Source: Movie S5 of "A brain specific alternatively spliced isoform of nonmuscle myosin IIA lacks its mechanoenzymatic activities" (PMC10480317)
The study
The authors compare human nonmuscle myosin IIA without an insert (IIA0) with a form carrying 21 extra amino acids in loop 2, near the actin-binding region of the motor head (IIA2). They use purified proteins made in Sf9 insect cells, as full-length myosin or as HMM, a shorter fragment missing the filament-forming tail region.

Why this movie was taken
It is one of a set of in vitro motility assays; others show each form alone or mixed full-length myosins. Here HMM IIA0 and HMM IIA2 are mixed 1:1 on a nitrocellulose-coated coverslip, with myosin light chain kinase used to phosphorylate the regulatory light chains, and ATP present. No cells are filmed. Red is actin filaments labelled with rhodamine-phalloidin; the myosin is unlabelled and not visible. TIRF microscopy, 100× objective, assay at 30 °C. Single panel. The printed clock runs from 00:00 to 00:50, probably minutes:seconds. Scale bar 10 µm.

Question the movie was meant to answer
How do actin filaments behave over time on a surface carrying equal amounts of the two myosin forms?

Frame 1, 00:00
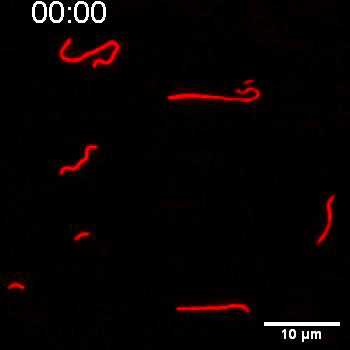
Actin filaments lie on a bed of invisible motors, an equal mix of HMM IIA0 and HMM IIA2. HMM keeps both heads but lacks the filament-forming tail, so each molecule sticks to the nitrocellulose and acts on its own. Once MLCK phosphorylates the regulatory light chains, the heads are released from their inhibited state and cycle through ATP. They bind actin, swing and let go, and because they step toward the barbed end, the filament should glide with its pointed end leading. Loop 2 contacts actin, so the IIA2 insert could alter how a head binds or how fast it cycles. Every filament longer than the motor spacing probably spans both forms, so its speed will show whether one dominates, for example by staying bound longer and dragging on the other.

Now, phalloidin-stabilised filaments of about 1.3 to 16 µm are held at the surface, sharp along their whole length in the thin TIRF layer. Several carry hairpins and zigzags much tighter than thermal bending usually gives free actin, so heads probably pin them at many points. One long filament is brighter along half its length, perhaps because two filaments overlap there. A single frame cannot show gliding or its direction.

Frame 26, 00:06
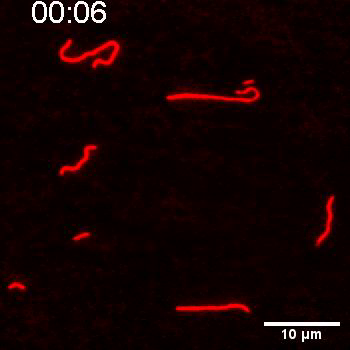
The mixed HMM surface is holding actin firmly but barely moving it over this interval. The hairpins and zigzags keep nearly the same paths, which supports pinning at many points, since free filaments would relax or wander. Filaments shift by no more than about 0.2-0.3 µm. The short filament straightens a little, the hairpin filament's upper tip settles inward by about 0.15 µm around 00:03, and the edge filament's lower end advances by about 0.1 µm, perhaps creeping along its own length. These shifts differ between filaments, so stage drift does not explain them all, but they are too small to give a gliding direction.

Net movement is below roughly 0.05 µm per clock unit. In the companion movie of HMM IIA0 alone, with the same kind of clock, gliding filaments advance by about 0.6-1.4 µm per unit. Attached heads are probably resisting those that pull, perhaps because IIA2 heads bind without driving useful movement. Damaged, rigor-like heads or incomplete phosphorylation could do the same.

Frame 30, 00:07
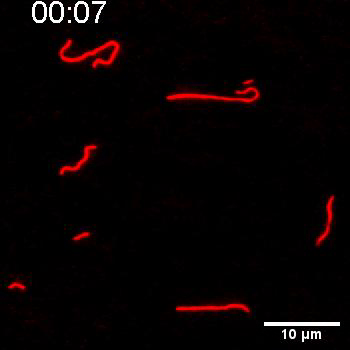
The mixed IIA0/IIA2 surface still holds every filament in place, with no gliding I can resolve over this step. Both ends of the edge filament stay put within the detection limit, but the slight creep suggested earlier, about 0.1 µm over six clock units, would be far too slow to show in one step, so it is neither supported nor ruled out. At a few tenths of a µm per second, and if the clock reads seconds, one step would shift an end by only about 0.1-0.3 µm, so this pair alone is weak evidence against slow gliding. The stronger point is that hairpins and end hooks have now largely kept their shape across 7 clock units.

Even the filament tips show no clear swing, so heads probably grip actin close to its ends. That fits many attached heads holding each filament, but it cannot tell whether IIA2 heads, damaged heads or unphosphorylated molecules are responsible.

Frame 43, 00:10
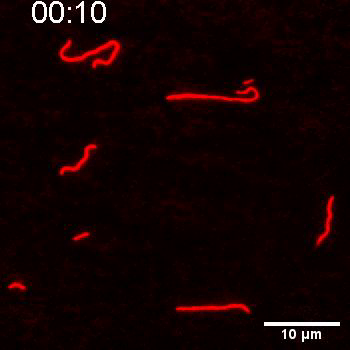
The mixed HMM surface still holds every actin filament, and the longer record now argues against gliding at ordinary motor speeds. If the clock reads seconds, a few tenths of a µm per second would have carried ends several micrometres by 00:10. Between 00:07 and 00:10 the ends of the long filaments stay within about 0.1 µm, which puts net movement at or below roughly 0.03 µm/s. Much slower creep is not excluded: compared with 00:00, the hooked filament's straight end lies about 0.15 µm ahead, and both ends of the edge filament have shifted about 0.1 µm the same way along its length. The edge filament's lower curve also looks slightly sharper.

The shortest filaments, about 2 µm or less, stay put without turning. They offer the fewest binding sites, so even they probably keep several heads attached at once. No filament breaks. Strongly bound heads remain the likeliest cause of the hold, perhaps with a weak pull against them, but which form supplies either is unresolved.

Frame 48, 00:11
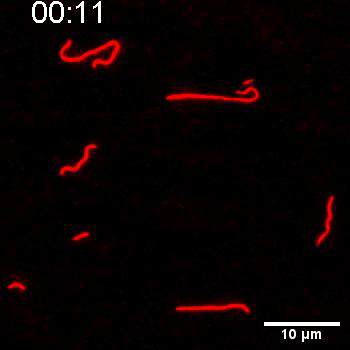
The mixed HMM surface still grips every actin filament, and none visibly glides over this step. The hairpin filament, the zigzag and the hooked end of the long filament keep the same paths and end positions to within about 0.1 µm. The slight sharpening of the edge filament's bend does not visibly progress in this single step, but one step is too short to say whether motors drive it.

The fixed paths also bear on the cause. Weak, brief contacts, as expected from unphosphorylated heads in ATP, should let a filament slide back and forth along its length or let its tips wander, and neither is visible. Long-lived attachments are therefore more likely, from slowly detaching heads or from damaged, rigor-like ones. In the companion movie of HMM IIA2 alone, actin is held just as still, so IIA2 could account for the grip. Actin stuck directly to exposed nitrocellulose would look the same, although filaments on HMM IIA0 alone do glide.

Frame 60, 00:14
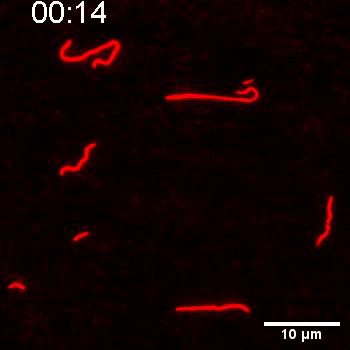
The mixed HMM surface keeps its grip, but actin is now straining and creeping against it. A small kink appears in the middle of the lowest filament, about 0.15 µm deep at 00:14 where the filament was almost straight at 00:11. Compared with 00:00, the hooked filament's straight end lies about 0.25 µm ahead, and both ends of the edge filament have moved roughly 0.15-0.2 µm the same way along its length. Pulling heads may be pushing actin against held sites, though slow relaxation of bent, anchored filaments could also contribute.

The zigzag filament's upper tip, bent sideways at 00:11, turns by about 10° between 00:12 and 00:13, roughly 0.15-0.2 µm at its end, to line up better with its neighbouring segment, then keeps that direction. The rest of that filament stays in place, so this is a local pivot. A head near the tip probably detached, letting the stiff filament spring out of its bend; a power stroke or rupture of a contact with bare nitrocellulose could also do it. Which form holds or pulls remains unresolved.

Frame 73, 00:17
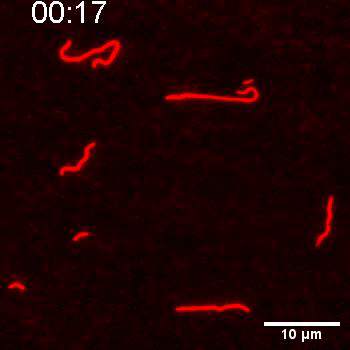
The mixed HMM surface holds actin through this interval without measurable travel, and only free tips show slight play. The hairpin, the hooked long filament and the edge filament keep their paths and end positions to within about 0.1 µm. If the clock reads seconds, even motion at 0.1 µm/s would have moved their ends by about 0.3 µm.

The zigzag filament's upper tip keeps its direction at 00:14 and 00:15, springs outward by about 0.15-0.2 µm at 00:16, then falls most of the way back by 00:17, left only a few degrees straighter than before. A short end beyond the last firm attachment is probably wobbling thermally, perhaps with brief head contacts, so no power stroke is needed to explain it. The kink in the lowest filament persists, so it was not a passing fluctuation.

Holding therefore seems firm along the filament bodies and looser at some ends. Its source, IIA0, IIA2, damaged heads or the coverslip, remains unresolved.

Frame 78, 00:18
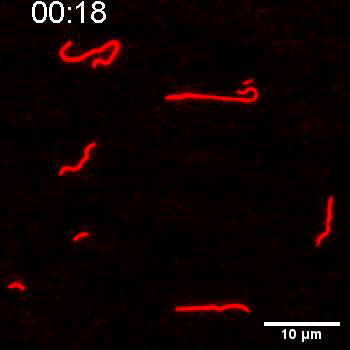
The mixed HMM surface still holds the actin filaments along their bodies, and loose ends now move on two filaments. The zigzag filament's lower tip, hooked sharply at 00:17, swings outward by about 0.2 µm and straightens that bend, while its upper tip and middle segments stay put. A gliding filament would carry both ends along its path, so this is local pivoting beyond the last firm attachment. The hairpin filament's upper tip moves the other way, curling inward by about 0.2 µm and tightening its bend.

Both ends of the zigzag filament have now shown play, so loose tips are probably not tied to the barbed or pointed end; they more likely reflect where the nearest anchor lies. Thermal bending can explain single swings of this size, although a head detaching, catching or pulling near a tip remains possible. The filament bodies do not visibly move in this step, which does not show which molecules anchor them.

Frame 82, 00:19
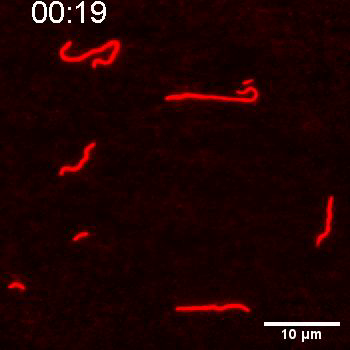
The mixed HMM surface holds every actin filament through this step, with no gliding and no new release. The zigzag filament's lower tip, which swung outward by 00:18, stays within about 0.1 µm of that position, and its upper tip also stays close to where it was. A single step cannot tell whether a head has recaptured the lower tip or it simply has not fluctuated far. The hairpin, hooked and edge filaments keep their bends and both end positions.

No filament shortens or loses a piece, so the mixed heads are not visibly severing actin, as can happen when active motors pull against firmly held sites. The slightly brighter background spans the whole field, so it probably reflects imaging rather than actin coming off the surface. If the clock reads seconds, the grip has now lasted 19 s, still without showing whether IIA0, IIA2, damaged heads or the coverslip provides it.

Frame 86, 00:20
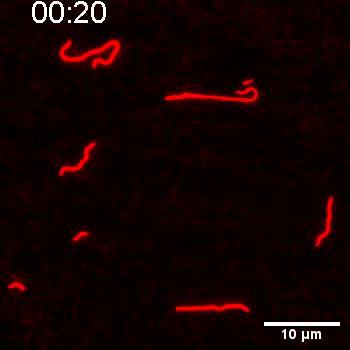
The mixed HMM surface still holds every actin filament body, but the hairpin filament's upper tip springs back over this step. It had curled inward by 00:18 and stayed so at 00:19; at 00:20 it returns outward by about 0.15 µm, opening its bend, while the rest of the filament stays put. A curl that reverses after about two clock units fits a tip bending thermally and being briefly caught, or elastic recoil once a contact lets go. The hooked long filament and the lowest filament keep their bends and both end positions to within about 0.1 µm. Slight changes in the short filament and at the lower end of the edge filament are too close to the detection limit to count as motor-driven.

The zigzag filament's lower tip has now stayed close to its outward position since 00:18. A head may have recaptured it, but the tip could also simply be resting near its relaxed shape, so this is not yet evidence of a new attachment. The background has dimmed again without any filament changing length, which supports the view that its brightening at 00:19 came from imaging rather than from actin. The identity of the anchors remains unresolved.

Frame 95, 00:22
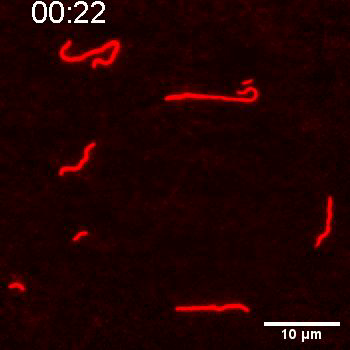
The mixed HMM surface still holds the filament bodies, with no clear release over this interval. The hairpin, zigzag and hooked filaments keep their bends and end positions to within about 0.1 µm. The edge filament's upper end leans inward by about 0.15 µm while its lower tip reaches slightly farther along the slanted segment. Compared with 00:00, the hooked filament's straight end now lies about 0.4 µm ahead, so creep near 0.02 µm per clock unit continues below what single steps show.

The persistent hook shows how firm the hold must be. With a bend radius near 1 µm and the stiffness known for phalloidin-actin, it probably stores tens of kT and would spring open quickly if freed. Anchors must therefore resist that recoil continuously, through long-lived bonds or many heads that never let go together. The second option softens my 00:11 inference that individual attachments are long-lived, and would let actin creep while its bends persist.

The zigzag's lower tip has stayed put since 00:18, which fits recapture or a relaxed resting shape. Whether IIA0, IIA2, damaged heads or the coverslip supplies the anchors remains unresolved.

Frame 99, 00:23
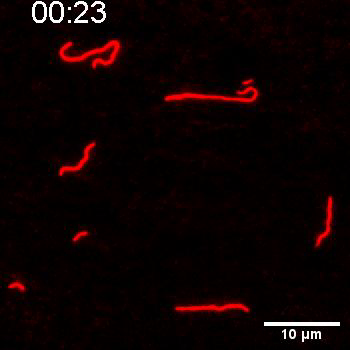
The mixed HMM surface still holds every actin filament along its body, while one end of the hairpin filament again shows clear play. Its upper tip curls inward by roughly 0.2-0.3 µm, as it did briefly at 00:18-00:19, tightening the bend, while the rest of the filament and its other end stay within about 0.1 µm, so this is not gliding. Relaxation alone would tend to open the bend, so recoil after a head lets go is a poor explanation unless the tip had been held outward.

Thermal bending could do it: for phalloidin-actin's known stiffness, an end about 1-1.5 µm past its last anchor should fluctuate by roughly 0.15-0.25 µm. A head catching or pulling the tip would look the same in one step. The zigzag's lower hook does not measurably change, so whether a head has recaptured that tip stays open. Which molecules form the anchors remains unresolved.

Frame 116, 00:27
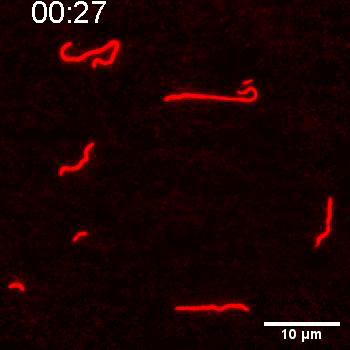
The mixed HMM surface still holds the actin filaments along their bodies, while the zigzag filament's upper end keeps working round in small steps. Between 00:24 and 00:25 its tip turns by about 7° and reaches outward by roughly 0.2 µm. By 00:27 it has drawn back along its own direction and keeps most of the turn, while the lower hook and middle segments hold still. With the turns around 00:13 and 00:16, it has rotated steadily one way, toward its neighbouring segment, rather than alternating between two positions.

If the clock reads seconds, this timing qualifies a purely thermal explanation: in plain buffer, a free phalloidin-actin end about 1 µm long should relax within tens of milliseconds. Pauses lasting many seconds suggest that heads repeatedly catch and release the tip, though a viscous additive or sticky coverslip spots could also slow it.

The hairpin's upper tip stays curled inward, which also fits capture. The hooked filament's straight end moves about 0.1 µm farther on, in line with its slow creep. The anchors' identity remains unresolved.

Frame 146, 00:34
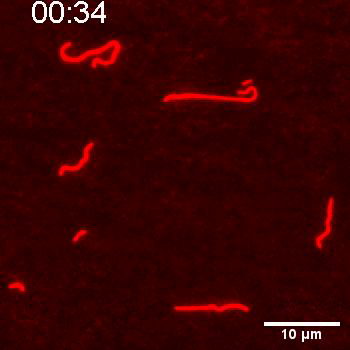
The mixed HMM surface still holds the filament bodies, but both ends of the edge filament now swing. Its last 1 µm or so at the lower end, which pointed away along the slanted segment at 00:27, turns back by about 0.4 µm around 00:30-00:31 into a clear hook and stays mostly turned through 00:34. Its upper end leans inward by a further 0.15 µm or so from 00:29, then snaps outward by about 0.3 µm between 00:32 and 00:33. The middle stays on its path, so both ends pivot beyond firmer anchors.

Because the lower bend tightens, simple release of stored strain explains it poorly. More likely, thermal motion carried the tip over and a head or sticky patch caught it; a power stroke at the tip is possible. The upper end's outward snap fits a strained bend being released. The hairpin's tip stays curled. If the clock reads seconds, such holds far outlast thermal relaxation and favour recapture.

The zigzag's upper end draws back by about 0.1 µm, and the short filament turns by about 10°. Which form, or whether the coverslip, holds the actin remains unresolved.

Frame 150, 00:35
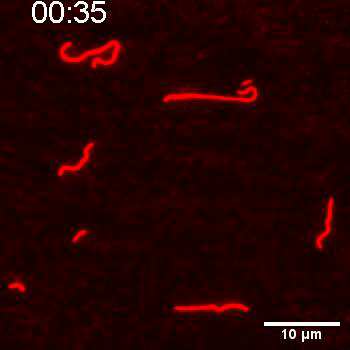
The mixed HMM surface still holds every actin filament body, with no gliding resolved and no clear release over this step. The hairpin, hooked long filament and lowest filament keep their bends and both end positions to within about 0.1 µm. The zigzag filament's upper tip does not measurably turn, but its lower tip edges outward by about 0.13 µm, a small shift that could be pivoting or creep along the filament.

The edge filament's lower end keeps the hook it formed around 00:30-00:31. If the clock reads seconds, a hold of about 4 s is far longer than a free end this short should need to relax in plain buffer, which modestly strengthens the case that something caught it. A head that stays bound, several heads taking turns, or a sticky patch of coverslip would all give this stillness, so the step does not show whether IIA0 or IIA2 contributes to the grip.

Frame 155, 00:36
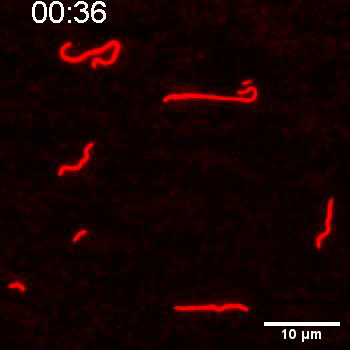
The mixed HMM surface still holds every actin filament, with no gliding over this step. The hairpin, zigzag, hooked and lowest filaments keep their bends and end positions to within about 0.1 µm, and the short filaments neither turn nor travel.

The only hint of play is at the edge filament's lower end, where the last part of the hook seems to swing back by about 0.1-0.2 µm, opening the bend slightly while the body and upper end stay put. This is close to the detection limit. If real, the tip is held more loosely than I suggested at 00:35, probably by a compliant or intermittent contact rather than a rigid one, with thermal motion or recoil from the bend moving it. It does not look like a sustained pull by a motor, and it cannot show whether IIA0, IIA2 or the coverslip makes that contact.

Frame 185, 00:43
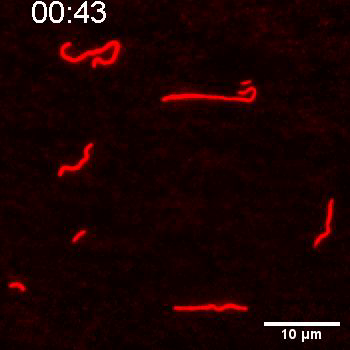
The mixed HMM surface has let go of the edge filament's lower tip, while still anchoring the bends of every filament. The hook that formed around 00:30-00:31 persists through 00:40, then opens at 00:41 as the tip swings back by about 0.5 µm into line with the slanted segment, where it remains. Bending strain stored in the hook probably straightened the tip once a contact broke. The slight opening I suggested at 00:36 was not the start of this release.

If the clock reads seconds, the contact lasted about 10 s. In other studies, a single IIA head in ample ATP usually detaches within about a second, though resisting load can prolong this. Several heads taking turns, a rigor-like head or a sticky coverslip patch is therefore likelier than one normally cycling head.

Filaments also keep creeping. Over this interval the hooked filament's straight end advances by about 0.15 µm, both ends of the lowest filament shift about 0.1 µm the same way, and the edge filament's upper end follows its body by about 0.15 µm. The hooked filament's end is now about 0.8 µm ahead of its place at 00:00, so the heads resist sliding strongly without stopping it completely.

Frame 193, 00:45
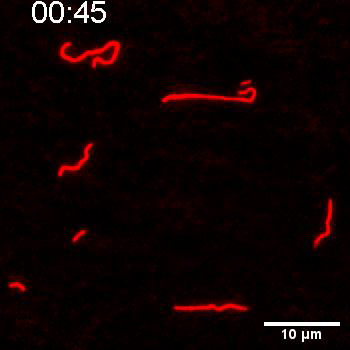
The mixed HMM surface still holds every actin filament, with no gliding and no clear new release over this step. The hairpin, zigzag and lowest filaments keep their bends and end positions to within about 0.1-0.2 µm, including the hairpin's inward curl.

The edge filament's lower tip stays near the line of the slanted segment and has not returned to the hook it left by 00:42. That fits the earlier reading that the straighter shape is less strained, although a new contact could also be keeping it there. The upper end of this filament leans inward by about 0.15 µm, and the straight end of the hooked long filament dips slightly. Both shifts are sideways rather than along the filament, so they probably reflect small bending of loosely held ends, not sliding by motors. The step does not distinguish IIA0, IIA2 or coverslip anchors.

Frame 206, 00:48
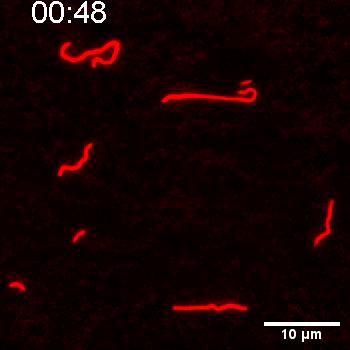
The mixed HMM surface still anchors every filament's bends, and the clearest play is at the edge filament's upper end. That end, which leaned inward at 00:45, swings back outward by about 0.2 µm by 00:47 and stays there at 00:48, sharpening the angle with the slanted segment while the lower tip stays close to its place. A sideways reversal like this fits a loosely held end bending thermally, perhaps between brief head contacts, better than a steady pull by motors.

The lowest filament tells a different story. Since 00:00 both its ends have moved about 0.35-0.4 µm in the same direction with little change in length, while its kink has stayed at the same place on the surface since about 00:15. The actin is therefore probably sliding slowly through a fixed bend, as if heads pull it past an anchor that holds its path. The hairpin, zigzag and hooked filaments keep their bends. The edge filament's lower tip has not re-formed the hook it lost by 00:42, consistent with that shape having been strained. Whether IIA0, IIA2, damaged heads or the coverslip holds the actin remains unresolved.

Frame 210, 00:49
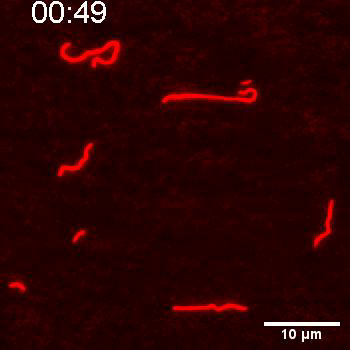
The mixed HMM surface still anchors every actin filament, with no movement resolved and no new release over this step. The hairpin, zigzag and hooked filaments keep their bends and end positions to within about 0.1 µm. The edge filament's upper end stays where it swung by 00:47. The background rises evenly while no filament shortens, as at 00:19, so this is probably imaging rather than actin leaving the surface.

The stillness of one step hides slow travel. Since 00:00 the hooked filament's straight end has advanced about 0.8 µm, the edge filament's upper end has followed its body by about 0.65 µm, and both ends of the lowest filament have shifted about 0.4 µm. If the clock reads seconds, that is roughly 0.01-0.02 µm/s. Directions differ between filaments and follow their own axes, so stage drift is a poor explanation. The mixture therefore behaves as a strongly braked surface that lets some actin creep, rather than as a perfectly fixed one.

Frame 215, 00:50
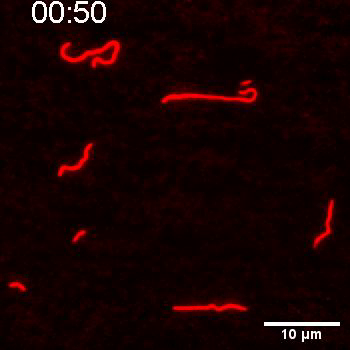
The mixed HMM surface ends the movie still anchoring every actin filament, with no new release in this step. The hairpin, zigzag, lowest, edge and hooked filaments keep their bends and end positions to within about 0.1 µm. The background dims again while filament lengths hold, which supports an imaging cause for its rise at 00:49.

Over the whole record, the equal mix binds actin and moves some filaments by only about 0.3-0.8 µm along their own lengths, while short ends pivot, catch and release. In the companion movies, filaments on HMM IIA0 alone glide at about 0.6-1.4 µm per clock unit and those on HMM IIA2 alone stay put. The mix is therefore far closer to IIA2 than to halfway. IIA2 heads are probably acting as a brake, staying bound long enough to resist the IIA0 heads, whose pull may drive the remaining creep. Later work by others describes IIA2 as lacking measurable gliding and having low actin-activated ATPase (PMC13158602). Gliding on IIA0 alone makes a sticky coverslip or failed phosphorylation less likely, though this movie alone cannot tell a slow IIA2 cycle from damaged IIA2 heads.

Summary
Surface-bound HMM IIA0 and IIA2 heads hold actin while moving most filaments extremely slowly along their own axes. Single steps are too small to show this, but they add up. Between 00:00 and 00:50, the long hooked filament's straight end advances about 0.8-0.9 µm, while its inner tip withdraws about 0.4-0.5 µm toward the bend. The lowest filament's two ends shift about 0.4-0.5 µm in the same direction. The edge filament's upper end follows its body by roughly 0.65 µm. The zigzag, the short filament and the smallest fragment creep about 0.2-0.5 µm, in directions that differ between filaments, so stage drift is a poor explanation.

This looks like strongly braked gliding, about 0.01-0.02 µm/s if the clock reads seconds. The main bends persist, showing continued anchoring. Loosely held tips swing: the zigzag's upper tip turns in one-way steps near 00:13, 00:16 and 00:25, the hairpin's curls at 00:18, reopens at 00:20 and curls again at 00:23, and the edge filament's folds into a hook at 00:30-00:31 that opens at 00:41.

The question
The movie answers it for actin: on the equal mixture, filaments stay attached, keep their lengths and creep by less than 1 µm over 50 clock units. Companion movies give the scale. On HMM IIA0 alone, gliding filaments advance about 0.6-1.4 µm per clock unit; on HMM IIA2 alone, filaments stay put apart from a common shift near 0.05 µm. The mixture is at least about 30 times slower than IIA0 gliding, so IIA2 probably dominates as a brake while IIA0 supplies the residual pull. Others report that IIA2 lacks measurable gliding (PMC13158602), and in other mixed-myosin gliding assays the slower motor dominates (PMC5829915).

The unlabelled myosin cannot show which heads hold or pull. Damaged IIA2 heads could also contribute, and slow relaxation of bent, anchored filaments could account for part of the creep.

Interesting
1. Filaments slide through fixed kinks. The lowest filament's kink appears at 00:14, stays at one place on the surface and deepens from about 0.15 to 0.27 µm while both ends shift past it; the edge filament's smooth curve becomes an angle. Heads may push actin past a held site. The kinks are clear, the cause only moderately likely. Removing ATP should stop their growth if cycling heads drive it; labelled HMM could locate the anchors.

2. The edge filament's tip stays hooked for about 10 s, if the clock reads seconds, far longer than thermal relaxation should take. Several heads, a rigor-like head or bare coverslip could catch it. The hold is clear, its source uncertain. Vary HMM density and ATP, and include a no-myosin control.

3. Filaments differ in mobility. The short filament below the zigzag gradually turns by roughly 20°, while the one near the opposite edge from the edge filament travels only 0.1-0.2 µm. Local anchor number or the mix of forms may vary. Confidence is low with so few filaments; track many against length and IIA0:IIA2 ratio.

